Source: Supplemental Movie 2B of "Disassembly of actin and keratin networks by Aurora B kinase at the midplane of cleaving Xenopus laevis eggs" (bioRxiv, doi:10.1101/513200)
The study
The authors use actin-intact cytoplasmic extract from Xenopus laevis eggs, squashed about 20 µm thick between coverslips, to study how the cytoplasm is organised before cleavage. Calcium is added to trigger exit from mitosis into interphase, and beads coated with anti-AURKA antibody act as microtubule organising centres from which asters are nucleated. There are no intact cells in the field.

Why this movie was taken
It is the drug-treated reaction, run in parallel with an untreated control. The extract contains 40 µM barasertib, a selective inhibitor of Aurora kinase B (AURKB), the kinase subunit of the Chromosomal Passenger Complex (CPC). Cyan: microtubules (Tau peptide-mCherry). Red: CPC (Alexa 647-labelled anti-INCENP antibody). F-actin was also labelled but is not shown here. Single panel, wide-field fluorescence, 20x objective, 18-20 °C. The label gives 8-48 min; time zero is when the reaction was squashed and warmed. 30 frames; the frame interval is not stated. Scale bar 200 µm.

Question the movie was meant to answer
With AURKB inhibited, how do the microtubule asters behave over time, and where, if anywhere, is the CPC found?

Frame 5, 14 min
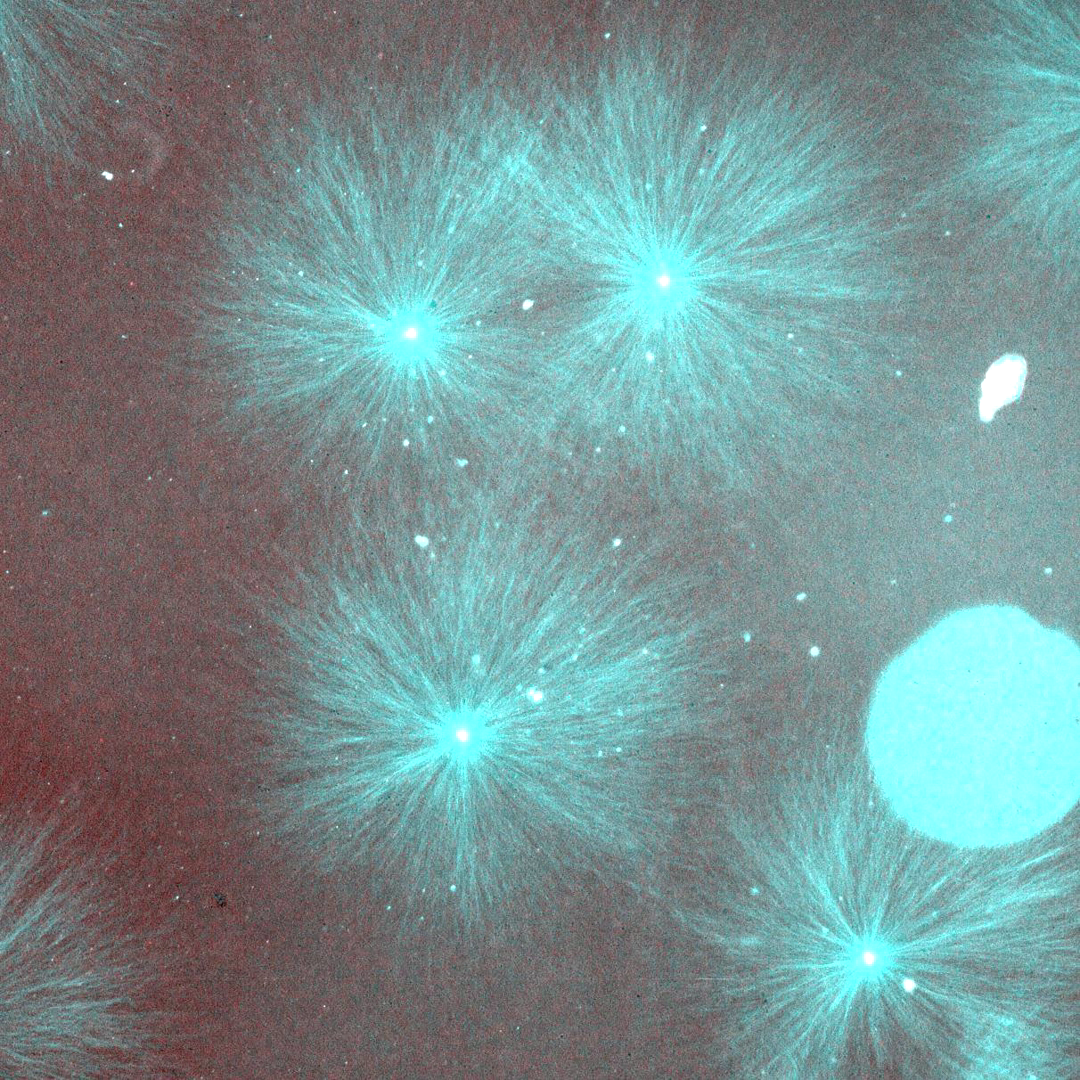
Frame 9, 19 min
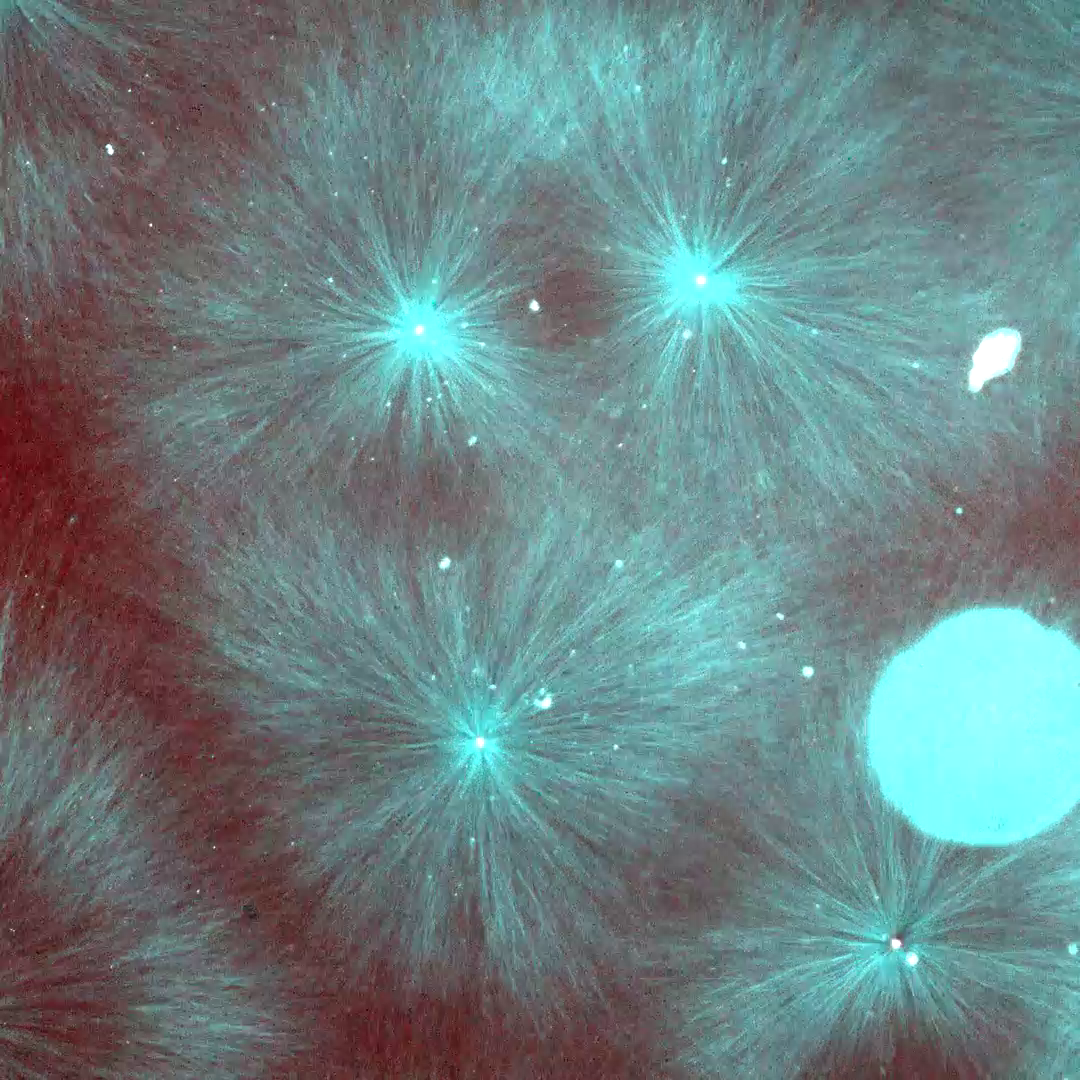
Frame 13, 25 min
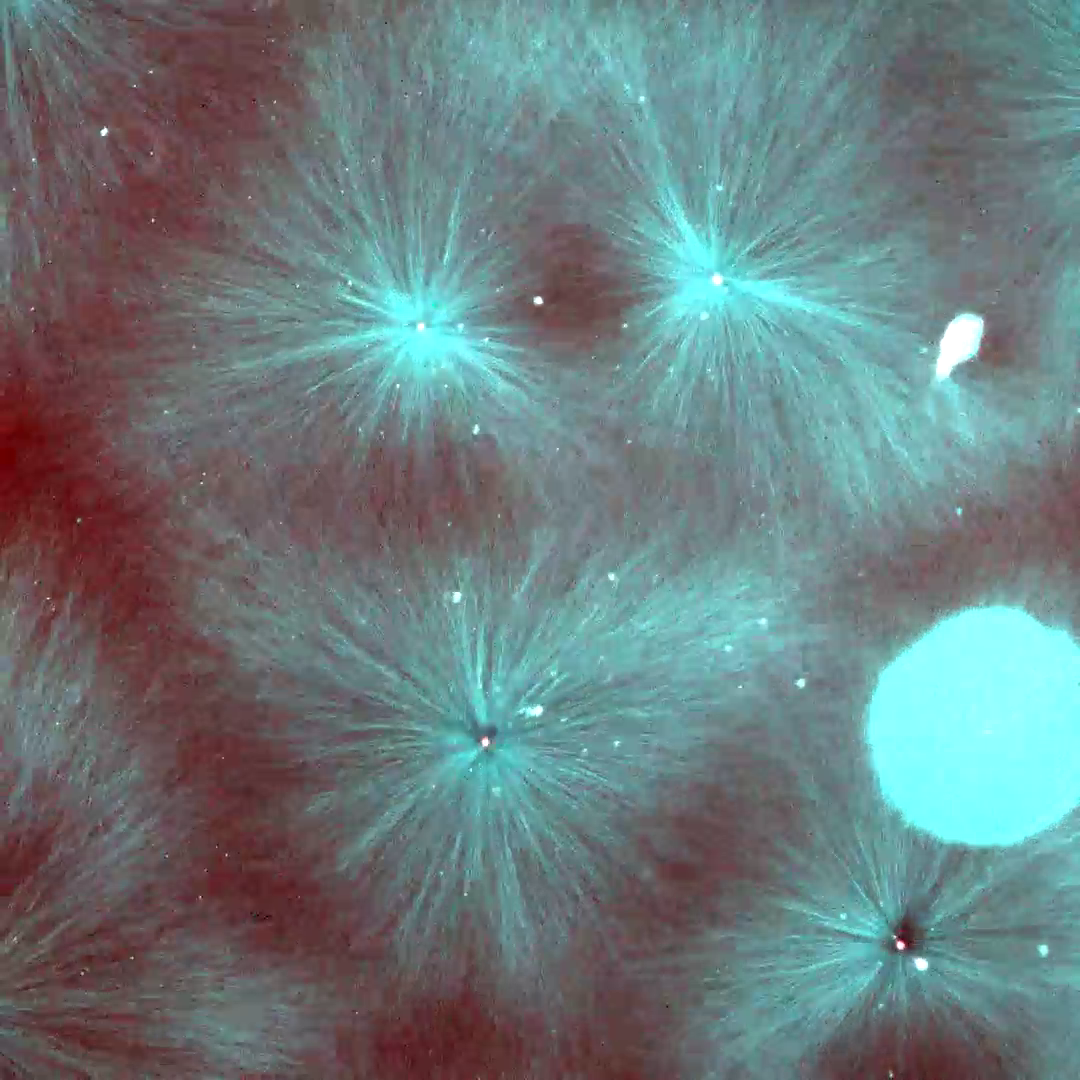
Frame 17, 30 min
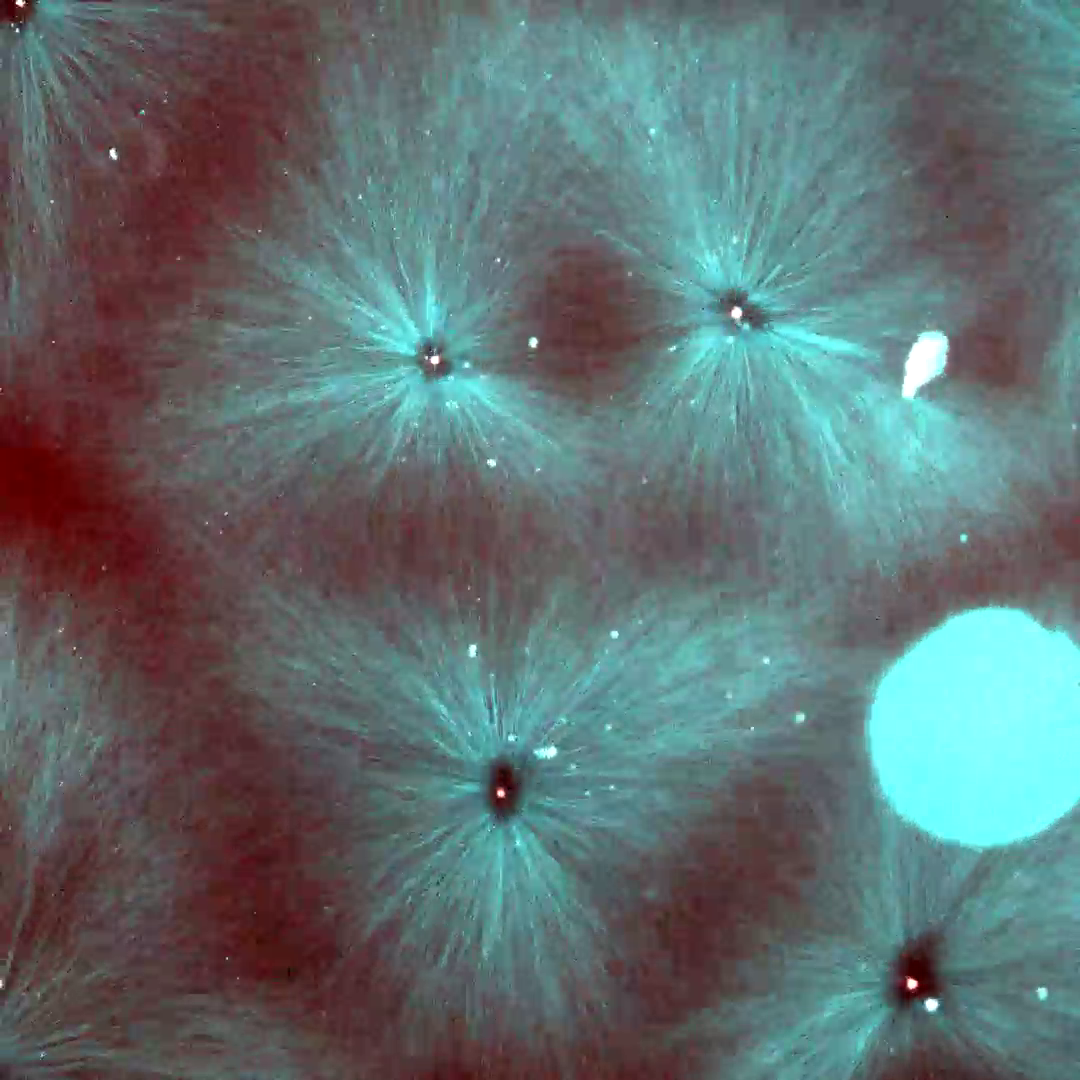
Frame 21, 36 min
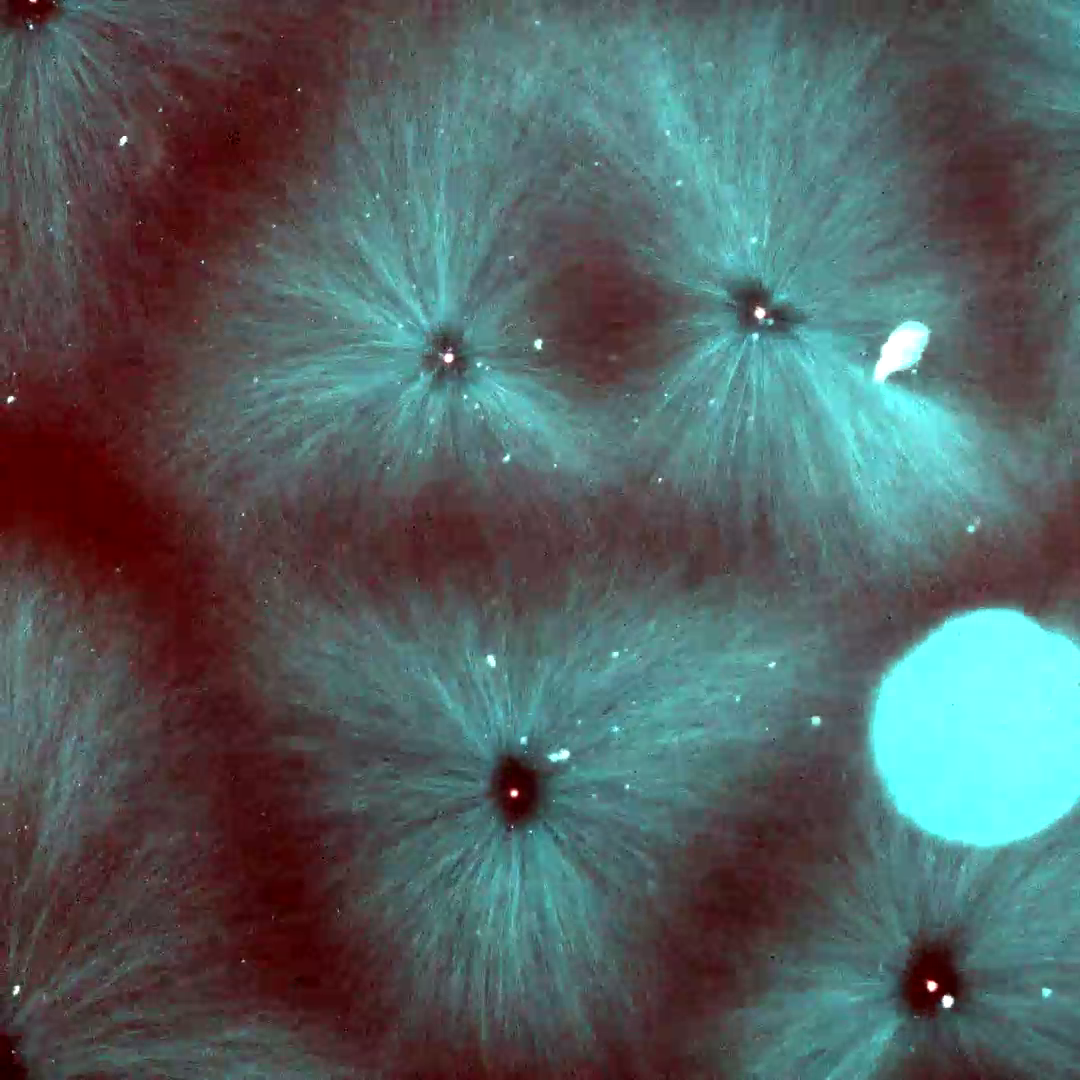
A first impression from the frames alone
With AURKB inhibited, microtubules are lost where the two asters meet head-on and persist longer where they meet obliquely. Seen: the pocket opens by about 14-16 min on the bead-to-bead line, close to the midpoint, and stays centred there while the beads drift and separate. Over the same minutes the asters cross in a dense meshwork above, where I estimate rays meet at roughly 70 degrees, and later in a bridge below. By 36-48 min the pocket is a diamond whose sides run along surviving rays, so whole angular sectors facing the neighbour seem to be missing. Inference: an AURKB-independent activity, such as residual PRC1/Kif4A or another antiparallel sensor, may remove or repel head-on overlaps but tolerate oblique ones. Soluble-factor depletion, or sideways gathering of microtubules, could also do this. Counter-evidence: the upper-right and lower asters are nearly continuous near their axis at 16-19 min and clear only later.

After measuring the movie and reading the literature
Microtubule-free pocket between asters despite Aurora B inhibition
With Aurora B blocked, one close pair of microtubule asters (1 pair in 1 movie) still loses its microtubules first on the straight line between the two centres, leaving a closed pocket; the paper already mentions such weaker boundaries, and whether the angle at which microtubules meet is the cause is untested.

The first reader's pocket is real, in one pair of asters in one movie. The tests that would name its cause, plus-end tracking, PRC1E or Kif4A depletion, and many pairs at matched distance, cannot be run here.

In this barasertib-treated extract the two upper asters touch and overlap at about 11-12 min, then lose microtubules on the line joining their beads. Midpoint signal falls from about 190 to 105 by 17.7 min and 14 by 48 min, with the minimum staying midway. At the same radius the far side of the left aster only falls from 164 to 145, while its facing side falls from 168 to 16. That excludes bleaching and simple thinning. Late blacks are clipped, and the pocket's widening depends on the measure: it grows at a fixed brightness but narrows at half depth, because the surrounding microtubules dim too.

Within this pair, head-on contacts go first: under 60% of peak by 17.7 min, against 30-33 min at 73-78 degrees. Yet at 111 degrees the two sides differ, 19 against 42.5 min, so angle is not the only influence.

Across the field, oblique contacts outlast head-on ones in 6 of 7 usable pair-sides, but by a large margin in only 4, and one is reversed. The left-lower boundary is nearly the same at 100 and 175 degrees. Angle, distance and neighbouring asters change together; in a joint regression each has only a weak effect. The untreated control also keeps oblique contacts longer on 4 of 5 usable sides. The trend therefore gives no special evidence for an angle sensor that works without AURKB. Two close pairs in a second drug-treated field, seen only as EB1 stills, lack an obvious pocket.

The best explanation is boundary activity that does not need AURKB and begins where the asters first and most closely meet. The paper says this: some barasertib asters form "less robust microtubule boundaries at later times", attributed to PRC1E + Kif4A pruning not fully dependent on AURKB. Fig 1B shows this pocket without comment. What remains unprinted there is its early, axis-first opening in this single pair. Nguyen 2018, the closest earlier work, could not be opened.

A side point: the two beads move apart by about 67 µm, although a later paper says AURKB inhibition blocked such movement. One pair cannot settle that.

Seen: the pocket, its timing and the missing facing sectors. Untested: PRC1E/Kif4A, and encounter angle as cause.

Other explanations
1. Distance or order of contact: midpoint is nearest and touched first, so clearing spreads outwards. For: pocket grows from the axis; same tendency in control. Against: bridge and high meshwork outlast the midpoint by more than their 1.5-11 min contact delay. 0.3 as main cause of the shape.
2. Third-aster effects and free space. For: proximity of a third bead has the largest, still weak, coefficient (-0.25); R-UR differs completely between its two sides. Against: L-R+ and L-R- both keep oblique microtubules. 0.25 as contributor.
3. Pulling apart or shortening with the beads. For: beads separate by about 67 µm; dark bands open at most borders; half-depth edges move away from the beads, 57 to 99 px, so the near-bead arrays do not shorten by that measure. Against: midpoint nearly halves by 17.7 min while separation grows about 12%. 0.2 as main cause.
4. Depletion of soluble factors in the gap. Not excluded. 0.1.
5. Sideways gathering into bridge and meshwork. Bridge runs along the bead axis, but neither brightens to match the loss. 0.1.
6. Bleaching, focus, display scaling. Rejected for the early pocket by same-radius far sectors; display clipping exaggerates late blacks.
Rivals overlap; figures do not sum to one.

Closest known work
Nearest opened: the source preprint 10.1101/513200. Same: boundaries without AURKB, PRC1E/Kif4A proposed. Left as new: early (by about 15-18 min), axis-first, closed pocket in 1 pair.
PMC7759381 (passages read): same extract; says AURKB inhibition completely blocked MTOC movement (not shown), whereas these 2 beads separate by about 67 µm. No angle analysis in passages read.
PMC13640693 (passages read): Aurora B inhibition prevents midplane microtubule and F-actin depletion in cycling extract; different dose and timing, opposite outcome.
PMC6200392 (passages read): purified PRC1/Kif4A, overlap geometry sets sliding; Kif4A attachment mostly at 0-30 degrees; no asters or clearing.
PMC6616649 (searched for angle, nothing relevant).
Not opened, not found in PMC search: Nguyen et al. 2018 MBoC, Prc1E and Kif4A within and between egg asters; it may already treat this.

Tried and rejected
Bleaching and radial thinning. A first pooled angle test gave within-pair correlations of mixed sign (L-R -0.91, L-B +0.49, B-BR -0.51, L-UL +0.34, B-LL -0.79, R-UR -0.32), but included points that never filled and non-independent neighbours; a check supersedes it and is kinder to an angle trend. Left-lower at 175 and 100 degrees on its clean side: 130, 50, 15 and 132, 66, 21 at 17.7, 32.8 and 48 min, nearly alike. Control bisectors show no axis pocket, though bead tracking there is approximate in early frames. F-actin in Movie 2A: faint dark streak at the pocket, 97 against 103-121 beside it at 21.8 min on a steep gradient; suggestive only. Ray orientation on the seam: coherence too low to tell crossing from merging. Debris tracking: eight tracks, too few to map flow.

